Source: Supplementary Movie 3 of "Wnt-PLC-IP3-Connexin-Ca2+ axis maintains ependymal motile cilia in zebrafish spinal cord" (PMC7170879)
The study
Ependymal cells line the fluid-filled central canal of the spinal cord and carry motile cilia. The authors disturb Wnt signalling, calcium handling and the gap junction protein Connexin43 (Cx43) in zebrafish embryos and examine the cilia and the cells that bear them.

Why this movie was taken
It is the control for calcium imaging in living embryos. A Tg(foxj1a:GCaMP6s) embryo was injected at the one-cell stage with a control morpholino and filmed at 2 days post-fertilization; a companion movie shows a cx43 morpholino embryo. The foxj1a promoter drives the calcium indicator GCaMP6s (green, brighter when calcium rises) in spinal ependymal cells. The paper notes that CSF-contacting neurons also express foxj1a. Single panel, confocal, dorsal view, anterior to the left. The label reads 3 s per frame for 60 frames (about 3 min); this file has 59 frames. Scale bar 20 µm (printed as 20,000 nm).

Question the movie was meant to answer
Does calcium in the spinal ependymal cells of a control embryo change over about 3 min, and if so, in which cells and when?

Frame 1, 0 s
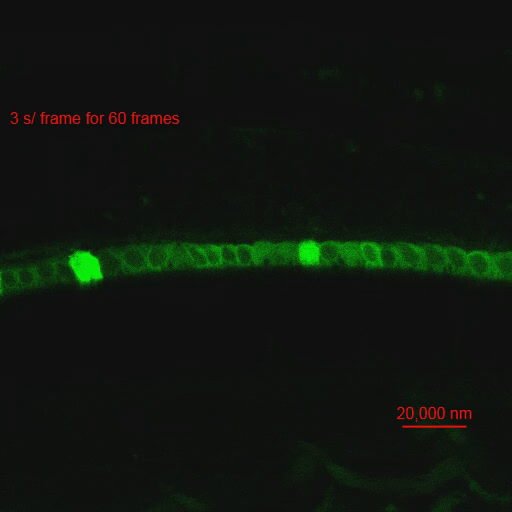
Ependymal cells line the fluid-filled lumen of the spinal cord and bear motile cilia (unlabelled here) that move cerebrospinal fluid; this plane cuts them as a single continuous row. At 48 hours foxj1a reporter cells lie mainly in the floor plate and are just appearing in the roof plate, while the lumen is still narrowing into the central canal (PMC5717339), so the row is probably one of these midline plates. Calcium can enter the cytoplasm through membrane channels or be released from the endoplasmic reticulum. In other epithelia, gap junctions or released nucleotides can carry calcium signals between ciliated cells (PMC1559610), so one cell's signal may spread or stay private. The control morpholino should leave Cx43 intact, so the movie sets the baseline: do these cells signal spontaneously, and do neighbours follow?

At the start, most of the row rests at low to moderate calcium, with GCaMP6s dim in the cytoplasm and largely excluded from the nuclei, which stand out as dark round centres. Two cells, about 70 µm apart, are far brighter, and a third bright edge shows at the anterior limit of the field. Their immediate neighbours remain dim, so no graded spread is evident at this instant. These cells may be caught in a calcium rise, but they could also simply carry more indicator, or be foxj1a-expressing CSF-contacting neurons, which are spontaneously active in zebrafish at about 1 and 3 days (PMC6143598, PMC10617989). One frame cannot separate these; a rise or fall in their signal would point to calcium.

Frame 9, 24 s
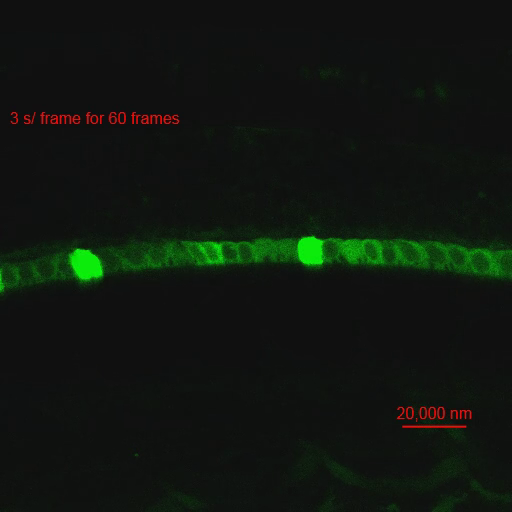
The more posterior of the two bright cells is raising its calcium: its GCaMP6s signal climbs over roughly the first 9 s, then stays high to 24 s. Expression cannot change that fast, so for this cell uneven indicator loading alone no longer explains the brightness. The plateau outlasts a brief single spike, so probably ER release, continued channel entry or repeated firing sustains it. The cell's apparent widening is partly detector saturation, which also hides any further rise.

About 30 µm anterior, a small group of one or two narrow cells brightens more weakly and later, most clearly by 21 to 24 s. The cells between this group and the bright cell stay near baseline, so no cell-to-cell wave is visible; independent activity fits better, though a diffusible signal or an out-of-plane route is possible. The anterior bright cell stays near saturation, leaving its state unresolved. Whether the active cells are ependymal or CSF-contacting neurons also remains open.

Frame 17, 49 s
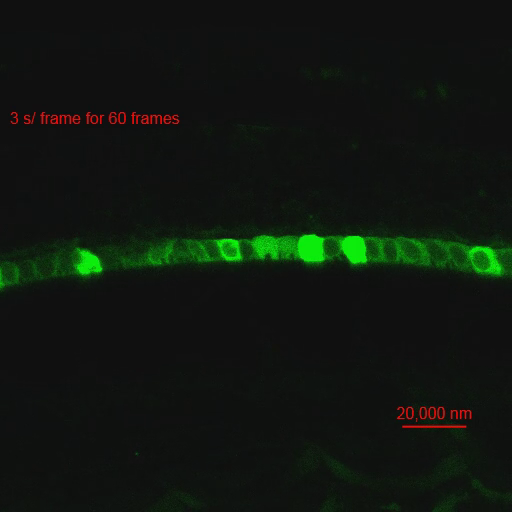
More cells along the row now raise their calcium, each on its own schedule. The first is a moderately bright cell or pair about 13 µm anterior to the sustained cell, which climbs from about 30 to 40 s; the tissue between them follows only weakly. The cell two places posterior to the sustained cell drifts up slowly, then jumps between 37 and 43 s to saturation, while the cell between them stays dim. A cell about 25 µm anterior and another about 50 µm posterior also brighten after 40 s, as cytoplasmic rings around dark nuclei. This scattered recruitment argues against a simple contact-to-contact wave, though a shared paracrine or fluid-borne cue, or messenger passing through an unresponsive cell, remains possible. The ragged edge of the sustained cell is probably a scan effect, not spread.

One signal clearly falls: the earlier narrow group returns to baseline by about 37 s while its cells stay in view, suggesting calcium clearance by pumps after a weak, brief rise. The anterior bright cell is harder to read. Its bright area shrinks by about 40% with its core still saturated, a dim neighbour takes its place and the row around it thins, so the cell is probably sliding out of the optical plane and a calcium fall is not yet shown. The ringed cells resemble their quiet neighbours in shape, which suits ependymal cells but does not exclude CSF-contacting neurons.

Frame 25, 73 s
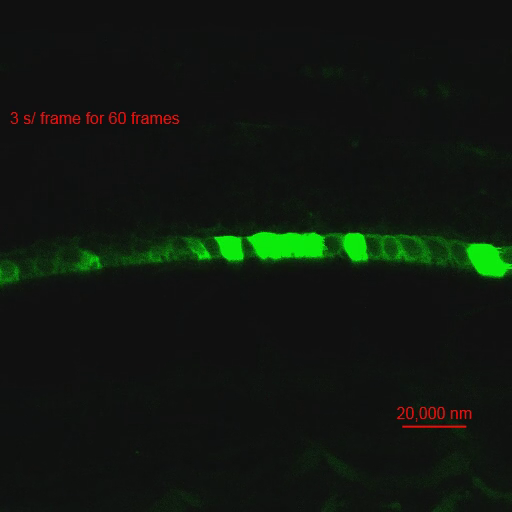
Calcium rises are now strong and clustered. The two cells seen earlier as cytoplasmic rings, one 25 µm anterior to the sustained cell and one 50 µm posterior, both saturate by 58 s, although they lie about 80 µm apart. Just anterior to the sustained cell, the farther part of a moderately bright group saturates at 55 to 61 s and the part touching that cell by 70 s, creating one active block. The block could reflect local messenger transfer, but its last member lay beside a bright neighbour for about a minute before peaking, and dim cells still sit among active ones. A further cell begins to brighten at 70 to 73 s about 10 µm in front of the anterior ringed cell, with a dim cell between. Coupling, if present, is therefore selective or gated by each cell's own excitability.

The anterior bright cell fades to a weak rim. Its brightest part loses at least a third of its signal between 49 and 73 s while nearby cytoplasm loses only about 15%, so its calcium is probably falling. However, the row there has also thinned to about half its starting depth as the tissue moves through the plane, so part of the loss is the cell leaving view. The slow rises of adjacent epithelial-looking cells favour ependymal cells over spiking neurons without proving it.

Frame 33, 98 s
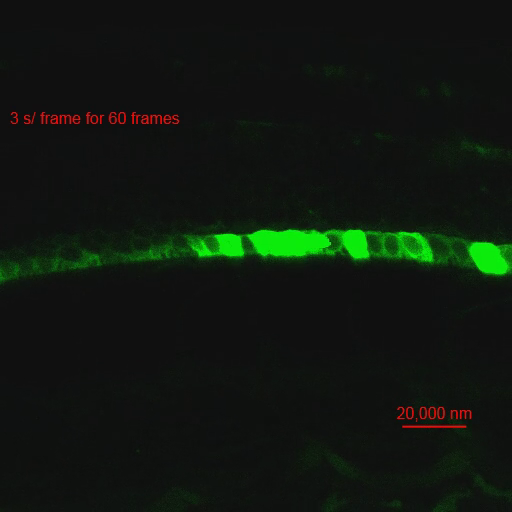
The active cells now hold their calcium high while a few quieter cells join late. The central block, the cell two places posterior to the sustained cell and the far posterior cell all stay saturated. The sustained cell has therefore been high for about 90 s, which suggests continuing entry or store release that outpaces pumping, although saturation could hide oscillations.

A ring-shaped cell about midway between the two posterior bright cells raises its calcium from about 90 s, with dim cells on both sides. The cell just posterior to the sustained cell, dim between two saturated neighbours for roughly 45 s, also lifts to a moderate ring by 92 to 98 s. At the anterior edge of the active region, a cell touching one saturated since about 58 s brightens around its dark nucleus at 98 s. It appears to be the same cell that rose weakly at about 21 s and recovered, so an ependymal-like cell can signal twice in this row, some 75 s apart; the quiet gap could be store refilling or a refractory period. The two contact cases permit local transfer, but with lags of about 40 s; the isolated ring fits private, probably store-driven excitability or a diffuse cue.

The once-bright anterior cell is now near baseline, but the row there shows as a thin strip under half its starting depth, so movement out of the plane contributes as well as clearance. Bright and dim cells still lie side by side, so coupling does not equalise calcium along the row.

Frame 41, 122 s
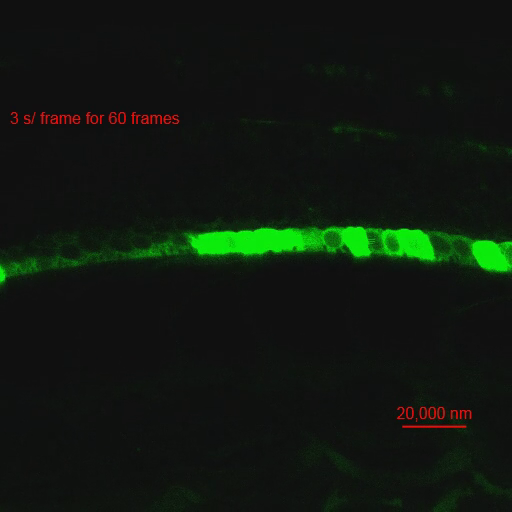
The central cells now fill in as one active stretch just as the sustained cell begins to recover. The anterior ringed cell rises first, and the dim cell between it and the central block follows by about 107 s; both are near saturation by 110 s. That gap cell had stayed quiet between bright neighbours for roughly 45 s, so contact alone was not sufficient. Local transfer through gap junctions or ATP may have contributed once the cell became excitable, but the timing cannot prove it.

From about 110 s the sustained cell dims to a moderate level, while its anterior neighbour stays saturated. Its pumps probably now outpace waning release or entry, ending a plateau of about 100 s, and each cell seems to terminate its signal on its own.

The late posterior ringed cell reaches near saturation, and its anterior neighbour's cytoplasm brightens more weakly. A separate cell at the anterior limit also brightens by 113 s, far from the cluster, which again argues against a single spreading wave.

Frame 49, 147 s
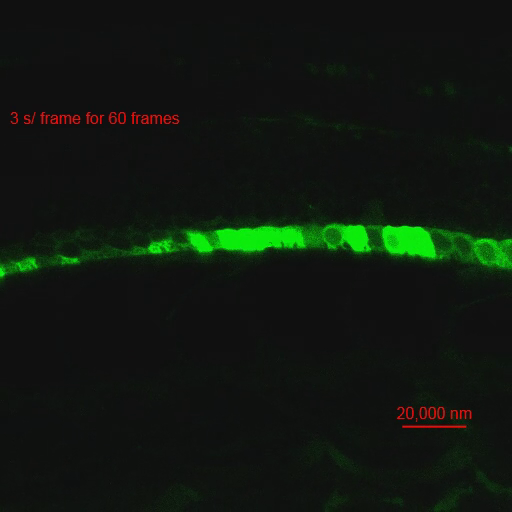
The cells now end their calcium signals one by one while new ones start elsewhere. The far posterior cell, saturated since about 58 s, begins to fall by 131 s and is a moderate cytoplasmic ring around a darker nucleus by 147 s, ending a plateau of about 70 s. The sustained cell sinks further toward baseline. Near the front of the block, the cell that saturated at about 104 s starts to fall at 128 s, opening a dim gap between neighbours that stay saturated; its plateau lasts only about 25 s, so duration is set by each cell. Pumps probably outpace waning release or entry in all three, and because other cells stay saturated, bleaching cannot explain the falls.

The anterior neighbour of the late posterior cell climbs to near saturation, lagging it by some 30 s. This fits delayed local transfer, yet the dim cell on its other side stays quiet between two bright cells, so any transfer is selective.

Small patches also brighten along the anterior row from about 137 to 143 s, in separate places and mostly within a few frames. Steps this quick suggest new calcium rises, but the anterior row is now a thin strip near the edge of the optical plane, so their true strength and cell outlines are uncertain.

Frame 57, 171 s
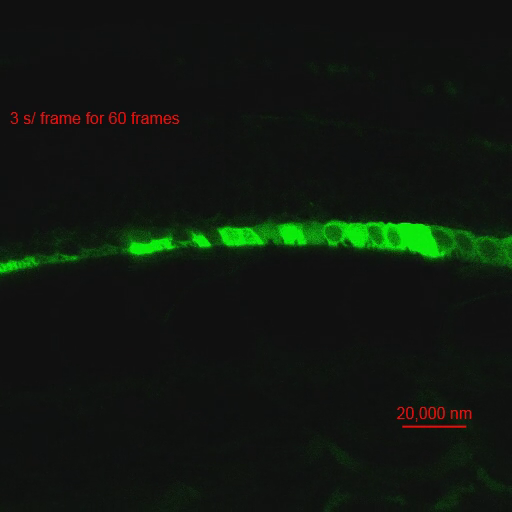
The row is turning over its active cells: the central stretch breaks up while others switch on at its flanks. A cell in the middle of the block begins to dim by about 156 to 159 s and is only moderate by 171 s. The anterior part slips below saturation by 168 to 171 s, while the sustained cell's anterior neighbour stays high. The second posterior neighbour of the sustained cell, saturated since about 43 s, also falls below saturation from about 153 s, ending a plateau of about 110 s, the longest timed in this row. Clearance therefore seems to be set cell by cell, not imposed across a coupled group.

The cell that was quiet between two posterior bright cells now raises its calcium, clearly from about 162 s, forming a cytoplasmic ring as the bright cells on both sides fall. It can respond after all, so messenger transfer may be delayed rather than blocked, although independent firing fits too. The far posterior cell sinks close to baseline.

About 20 µm in front of the block, one patch is nearly saturated by 153 s and the tissue just anterior to it jumps up at 156 to 165 s, roughly 10 s behind. These rises are too strong and abrupt to be mainly tissue movement, although the row is thin here; the order would suit transfer between neighbours or two separate starts. Nearly three minutes of slow, staggered plateaus still favour ependymal cells, but do not identify them.

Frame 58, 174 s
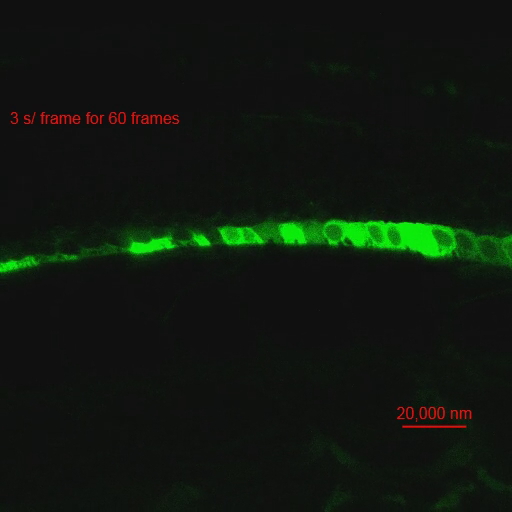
One more cell joins as the movie ends: the cell touching the posterior side of the saturated late posterior cell raises its calcium. Its cytoplasm had crept up slightly since about 153 s and now brightens to a clear ring around a still-dark nucleus, while the next cell back stays dim. The tissue also moves about twice its usual step here, so more than one 3 s scan has probably passed and the rise may not be unusually fast. Focus drift is still unlikely to explain it, because the next cell does not change. Direct contact permits local transfer, but the neighbour had already been saturated for about a minute, so the rise probably also depended on the cell's own excitability. The movie ends too soon to show whether it becomes a plateau.

The anterior patch and the sustained cell's anterior neighbour stay high. The front of the block sinks further, with its nuclei showing dark again. So over three minutes this control row signals spontaneously and asynchronously, without a clear travelling wave. Whether Cx43 contributes needs the companion movie, and cell identity remains unproven here.

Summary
Ependymal cells line the central canal and can raise cytoplasmic calcium by channel entry or ER release, then clear it with pumps. In this control row, GCaMP6s reports rises that start, persist and end cell by cell. At 0 s two cells are very bright. The posterior one climbs over about 9 s and stays high until about 110 s; the anterior one fades by 98 s, partly because the tissue there moves out of the optical plane. More cells join from about 30 s, often with dim cells between them. By 55 to 70 s several are saturated and a central block forms, which fills in further by 110 s, when activity peaks. From then the row turns over: the front of the block falls from 128 s, the far posterior cell from 131 s, the second posterior neighbour from about 153 s and the rest of the block from about 156 s, while cells on both flanks switch on, one of them in the last frame. Staggered starts and ends fit gated, mostly cell-autonomous signalling, possibly with selective local transfer. Coupling does not equalise calcium.

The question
Yes, calcium changes, spontaneously and asynchronously, in many cells of this control row. The sustained cell rises by 9 s and falls from 110 s. Its second posterior neighbour jumps at 37 to 43 s, the flanking ringed cells saturate by 58 s, the block by 55 to 110 s, the late posterior pair rises from about 90 s and the anterior patch at 140 to 165 s. One cell appears to signal twice, at about 21 s and again from 98 s. Compare 0, 49, 98, 147 and 174 s. The answer is clear on whether and when, but partial on which cells: ependymal and CSF-contacting neurons share the promoter, saturation hides peaks, and the anterior row slides through the plane. In the companion cx43 morpholino movie only one cell within the field saturates, for about 25 s, and one brightens at its edge. That contrast fits a need for Cx43, but it is one embryo each, in planes that cut different numbers of cell rows.

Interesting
1. Some cells hold calcium high for 70 to 110 s, while one nearby saturates for only about 25 s. This could mean sustained entry or store release set by each cell, perhaps tuning cilia. The durations are fairly certain; oscillations may hide in saturation. Test with lower gain, store depletion or channel blockers, and simultaneous cilia imaging.

2. Some cells stay quiet beside bright neighbours for 30 to 45 s, then rise. This could reflect delayed messenger transfer through gap junctions or ATP, independent firing or, in the cell that signals twice, recovery from its own first rise. The lag is clear, the cause unknown. Test by uncaging IP3 in one cell, with and without Cx43 or purinergic block, and compare neighbour timing with shuffled data.

3. Activity builds and then ebbs: the saturated area grows about sixfold from 0 s to about 110 s, then halves by the end. This could be a natural bout, or a response to laser light or mounting that runs down. The rise and fall are fairly certain, the cause is a guess; the companion embryo shows no such build-up, though its laser settings are unknown here. Test with varied laser power, dark intervals and longer recordings.

